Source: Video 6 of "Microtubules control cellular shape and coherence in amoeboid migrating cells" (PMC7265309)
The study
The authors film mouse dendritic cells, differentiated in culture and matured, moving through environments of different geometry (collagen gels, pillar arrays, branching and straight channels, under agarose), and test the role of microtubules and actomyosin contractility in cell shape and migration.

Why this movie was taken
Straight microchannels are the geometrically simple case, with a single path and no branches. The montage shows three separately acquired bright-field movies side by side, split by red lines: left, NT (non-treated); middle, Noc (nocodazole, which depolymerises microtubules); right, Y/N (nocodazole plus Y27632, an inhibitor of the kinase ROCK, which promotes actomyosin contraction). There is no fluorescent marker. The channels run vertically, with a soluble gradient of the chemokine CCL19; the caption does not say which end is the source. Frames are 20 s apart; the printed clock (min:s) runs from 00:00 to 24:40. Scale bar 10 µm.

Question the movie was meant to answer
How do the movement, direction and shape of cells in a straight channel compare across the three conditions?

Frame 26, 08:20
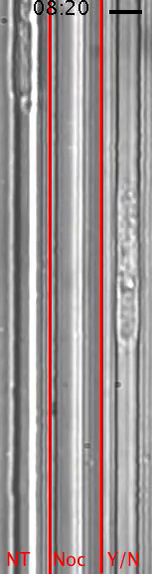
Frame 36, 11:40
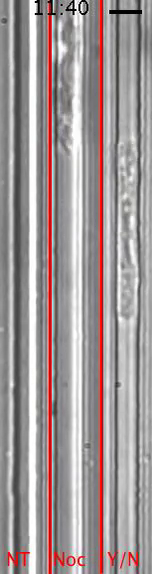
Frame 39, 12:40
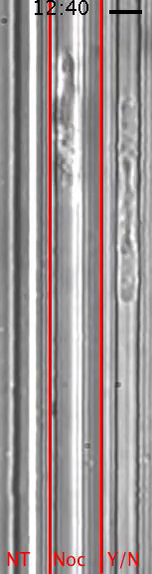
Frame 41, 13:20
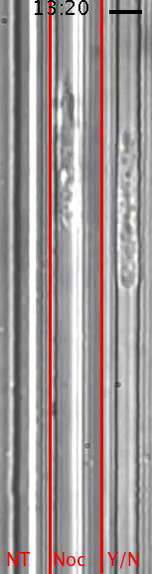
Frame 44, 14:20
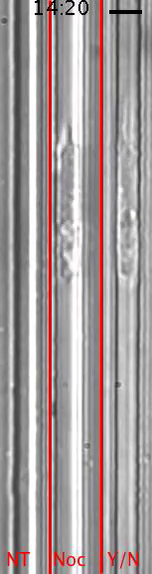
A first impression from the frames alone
Possible quasi-regular back-and-forth migration without microtubules, with turnarounds about 7 min apart. Seen: the trailing end leaves at about 06:40-07:00. A tip enters from the same end at about 09:00, advances, and turns round in view at about 14:20-14:40. That end leaves again by 19:40, and another tip enters after 23:40. Inference: if this is one cell, and its outward and return trips out of view took equal time, the turnarounds of this cell end fall near 07:50, 14:30 and 21:45, roughly 7 min apart. That spacing would suit a contractility-driven polarity oscillator better than rare random switching. The cell crawled efficiently between turns, so the fault may lie in how long an axis lasts rather than in motility. Cell identity, the turning points out of view and the equal-time assumption are all unproven, and three turns cannot establish a period. Established in other cells: microtubule loss raises RhoA activity.

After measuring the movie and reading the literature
Back-and-forth crawling without microtubules; rhythm unproven
A dendritic cell without microtubules crawls at normal speed but turns round in a straight channel, as the authors already report, and the suggested seven-minute rhythm rests on one visible turn and two turns guessed from outside the picture.

The test the rhythm claim needs, many reversal intervals from cells followed throughout, cannot be run here. There is one nocodazole channel, one turn in view and two turns guessed off screen.

Dendritic cells normally crawl one way along a straight channel. The nocodazole cell moves up and out of view, a tip comes back, it turns in full view, leaves, and a tip reappears at the end. Kymograph and edge tracking confirm this: out at 6:50, back at 8:46, turn near 14:28, out at 19:42, back near 23:45. The one untreated cell goes straight through within ten minutes. The one cell given nocodazole plus Y27632 nearly stalls but does not turn as a whole.

Crawling is intact: 14-17 um/min on the three well-measured passes, against 16.4 untreated. At the visible turn the front makes a last extension at frame 44 and withdraws, and the tapered rear becomes the new front within about a minute. The cell had already crossed this stretch freely. Length and speed match between passes, so this is probably one cell, though it is unlabelled.

Extrapolation reproduces the reader's numbers, 6.75 and 7.15 min. The visible turn is symmetric in time, which favours the equal-time assumption for that turn only. But the hidden turns are fixed only within gaps of 1.9 and 4.1 min, giving 5.7-7.6 and 5.2-9.3 min, and random switching would look that even 24% of the time. In Video 5 a nocodazole cell that had been split at a junction turned at about 46, 51-54 and 64 min, unevenly. The control there also backed up at the junction, so a reversal alone is not specific to nocodazole.

The biology is in the paper. The caption points out "directional oscillations"; the text reports frequent direction changes with intact locomotion, rescue by ROCK inhibition, and contractility unstable in position. Fig. 3e,h show an out-and-back trip and lower persistence. RhoA activity and myosin phosphorylation rise in these cells. Fig. S5l adds that losing Lfc raises persistence of nocodazole-treated cells in straight channels, by eye only partly. T cells showed the same turning and rescue on a 2D surface in 2010. Against generality, nocodazole made the rear of HL60 cells in channels less responsive.

What remains is a statistical question about interval clustering, not addressed in the passages and figures I read; ten to twenty intervals would settle it. I give a true oscillator about 10%. The observation stands, the phenotype is known, the mechanism is the paper's and untested in this movie, and periodicity cannot be judged.

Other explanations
1. Quasi-periodic oscillator of about 7 min (about 10%). The test it needs, a distribution of intervals from many cells, cannot be run on 2 intervals. For: point estimates 6.75 and 7.15 min (P=0.03 for two exponential intervals this close); the visible turn is time-symmetric. Against: with the real bounds P is 0.24; the 2 Video 5 intervals are uneven.
2. A different cell on at least one pass (about 15%). For: no label. Against: matched length and speed.
3. Fixed obstacle or collision at the in-view turn (under 5%). Against: the cell crossed that stretch freely in frames 1-8, and nothing is visible there. Off screen not excluded; gaps of 1.9 and 4.1 min imply turns about 16 um apart only if speed was constant.
4. Flow or pressure (under 5%). Against: rear and front exchange shape at the turn.
5. Ordinary reversals unrelated to microtubules (about 5% as the whole cause). For: some untreated cells also have low persistence (whiskers in Fig. 3h and 6j). Against: the population difference in Fig. 3h.

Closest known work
PMC7265309 (source, opened) is the nearest: same movie, phenotype, ROCK explanation and the word oscillations; left as new is only whether the intervals are regular, which is undecided. PMC2808253 (opened): nocodazole-treated T cells keep speed, turn often and regain persistence with Y27632; 2D surface, no period in the passages read. PMC8595366 (opened): HL60 cells in straight channels; nocodazole raises non-responders and leaves the reversing fraction comparable to control, under optogenetic stimulation. PMC7380942 (abstract only): periodic RhoA/Rac1 waves, not microtubule loss. PMC4328143 (abstract only): contractility fluctuations trigger a stochastic switch in motility.

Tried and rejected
Drift or duplicated frames as cause of the turn: static background, no zero-difference frames. Fixed obstacle at the in-view turn. Is Fig. 3e this very cell? Trip time at a comparable height is about 12 min in both, but length at figure scale reads about 31 um against 44-49 um (by eye): undecided, and figures are not in the sandbox for pixel comparison. Locating the hidden turns from slowing before exit: no slowing seen, so no help.

